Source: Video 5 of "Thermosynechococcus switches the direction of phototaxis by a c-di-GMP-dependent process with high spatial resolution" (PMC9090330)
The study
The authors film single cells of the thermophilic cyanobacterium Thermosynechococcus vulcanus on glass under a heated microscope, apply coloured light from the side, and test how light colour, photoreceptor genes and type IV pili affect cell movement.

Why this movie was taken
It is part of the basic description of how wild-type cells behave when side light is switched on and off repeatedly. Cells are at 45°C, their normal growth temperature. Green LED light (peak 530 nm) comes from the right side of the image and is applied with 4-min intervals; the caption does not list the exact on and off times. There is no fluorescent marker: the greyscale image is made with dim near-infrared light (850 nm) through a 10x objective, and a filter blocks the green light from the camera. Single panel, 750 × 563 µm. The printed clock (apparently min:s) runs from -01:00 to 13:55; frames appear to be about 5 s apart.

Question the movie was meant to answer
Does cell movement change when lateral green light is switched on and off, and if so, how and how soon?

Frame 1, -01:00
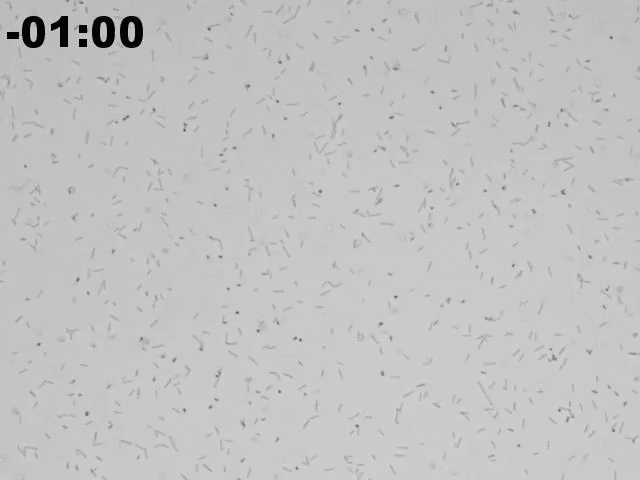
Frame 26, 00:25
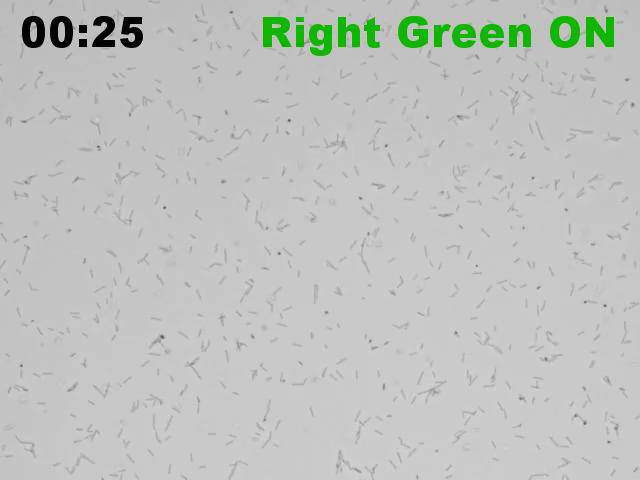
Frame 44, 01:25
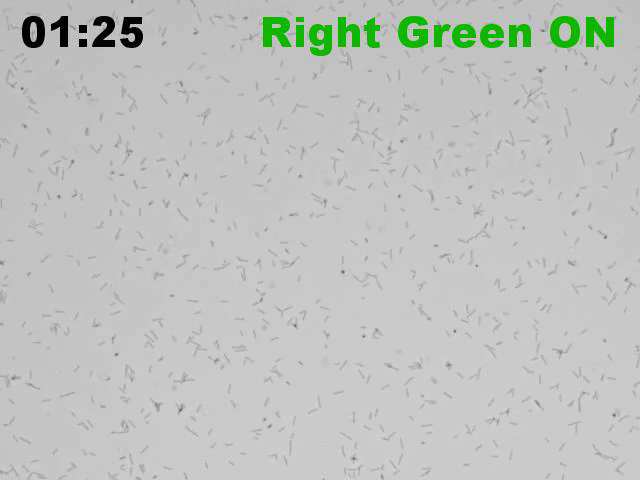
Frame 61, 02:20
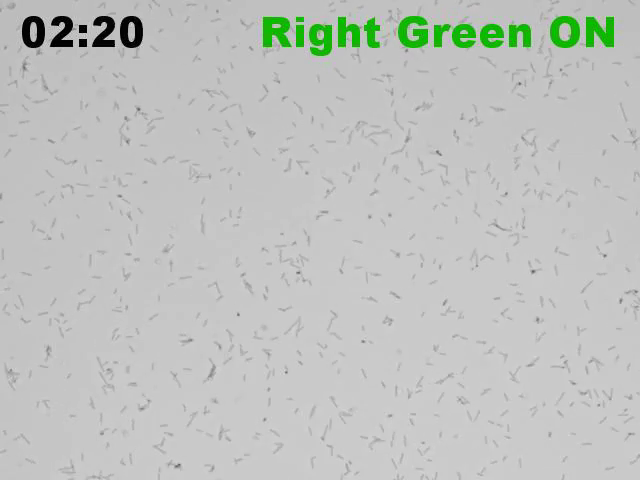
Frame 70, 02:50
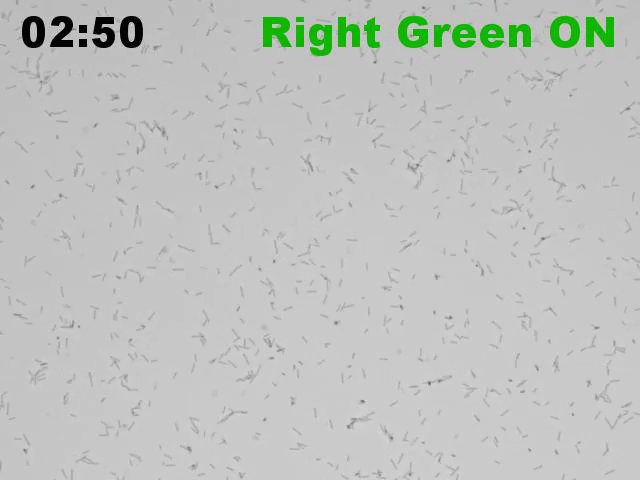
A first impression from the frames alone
Two-step light response: posture and contacts change before direction. End-on spots drop and rods join chains within about 10-20 s of lamp-on, whereas the lampward bias appears at about 30 s (first period) and 20-30 s (second). The order repeats. One signal could drive both with different thresholds, or a fast general change in pilus activity could precede slower spatial biasing. The separation suggests that light presence and light direction are handled by partly separate steps.

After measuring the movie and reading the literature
Lamp-on flattens and chains cells before steady drift
In six of six movies, the first switch-on of side light made rod-shaped cyanobacteria join into chains about 10-30 seconds before steady drift along the light axis was established, but in the second light period of the main movie chaining and drift came together.

The tests that would settle the reader's idea are missing or partly against it. No movie shows vertical light of equal strength, the pilus-mutant movie was not opened, and in the second light period of Video 5 chaining and drift rose together (lag 0.2 s [-2.9 to 2.8]).

What is solid concerns the first lamp-on. The paper says that little directed movement is seen for about 30 s. In Video 5 this wait is busy: upright cells, seen as dark dots, fall from about 132 to 49 in 10 s, and chained area doubles by 25 s. Drift to the lamp reaches half only at 34 s, some 22 s after chaining. Chaining precedes bias in 6 of 6 first lamp-ons (Videos 1, 4, 5, 6, 7, 8), by 10-30 s, for green and for green plus blue, and in one movie lacking SesA. Isolated cells are near zero drift in that window in 5 of 6, so chains do not simply hide it. Focus change is too small to explain the loss of dots in the four movies tested.

Several results narrow the meaning. Upright cells also decline after lamp-off, clearly in 5 of 6 cases, so the flattening is not special to light coming on. A brief early drift towards the lamp appears within 10 s in 4 of 6 first lamp-ons, strongest in Video 6, where cells later move away. The early step therefore cannot be called blind to direction. In Video 4 the dot dip is weak (z -2.5).

My reading is that returning light quickly raises motion and contact, and that stable steering takes longer. That pili cause the early step is inferred; the paper shows only that pilus mutants do not move. One pathway with a fast and a slow read-out is at least as good as two signals, and it fits the zero lag in Video 5 better. In Video 7 direction reversed at 2 of 2 colour changes without a clear dip, but cells already lit may have been unable to show one.

The paper plots the delay (Fig. 2F), describes fast aggregates under blue or red that move randomly, and plots more joined cells after light (Fig. 6B). What is left as new is the timing: flattening and chaining inside the delay at first lamp-on. I found that neither there nor in the papers I could open. It is a sound small observation with an open mechanism.

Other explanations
1. One signal, two read-outs (fast motion and contact, slow build-up of left-right asymmetry): about 55%. For: lag 0 s at second lamp-on of Video 5. Against: reversals in Video 7 without a dip (2 of 2), a weak objection. Not excluded by any test available.
2. Energy step-up on light return rather than a photoreceptor for the early step: about 40%, compatible with either wiring. For: near-arrest within 15 s of lamp-off (link speed 3.8 to 1.1 px); persists in delta-sesA. Against: initial dark cells already moved well. Untested.
3. Flattening is a response to any abrupt light change: about 40% for the spot loss only. For: spots drop after lamp-off in 5 of 6. Against: loss is slower there, cells are nearly still, and Video 5 chains do not grow.
4. Direction starts at once but is masked by tugging: about 10%. For: brief early lampward drift in 4 of 6 first lamp-ons. Against: isolated cells near zero at 10-25 s in 5 of 6; Video 7 is the exception (0.33 +- 0.15, later 1.01).
5. Focus shift or lamp leak: under 3%. Against: flat background, small sharpness change, recovery with lamp on.
6. Faster cells merely collide more: about 30% for chains; does not explain the loss of upright cells.

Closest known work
Nearest opened: PMC9090330 (source). Same movies; reports the ~30 s delay, fast microcolonies, and more joined cells after light. Left as new: upright cells drop and chaining rises within that delay, before stable bias, at first lamp-on.
PMC5340875 (opened in passages): Synechocystis regains bias within the 100 s minimum interval after green returns, speed down ~40% in the dark; too coarse to order steps.
PMC12288463 (opened in passages): review; upright walking and motor relocation, no early posture step found.
PMC4758948 and PMC8609350: abstracts only; direction sensing and review.
Nakane & Nishizaka 2017: cited by the source for the Synechocystis delay, not read. PMC10807798 could not be opened.

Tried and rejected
270 frames as time points: one in three is a duplicate. Focus or lamp leak: rejected. Bias hidden within chains: mostly rejected (isolated cells, 5 of 6). Repeat of the chain-then-bias order in the second period: rejected. 'Direction-blind' early step, as in my first draft: withdrawn after the early lampward drift in 4 of 6 first lamp-ons. 'Lamp-on-specific' flattening: withdrawn, lamp-off also lowers spots in 5 of 6. Video 6 second period: uninformative. First chain fits failed, redone. Absolute speeds not used: links capped at 12 px. Video 1 clock prints 1 s per frame; 4 s used by analogy with Videos 4 and 7, an inference.

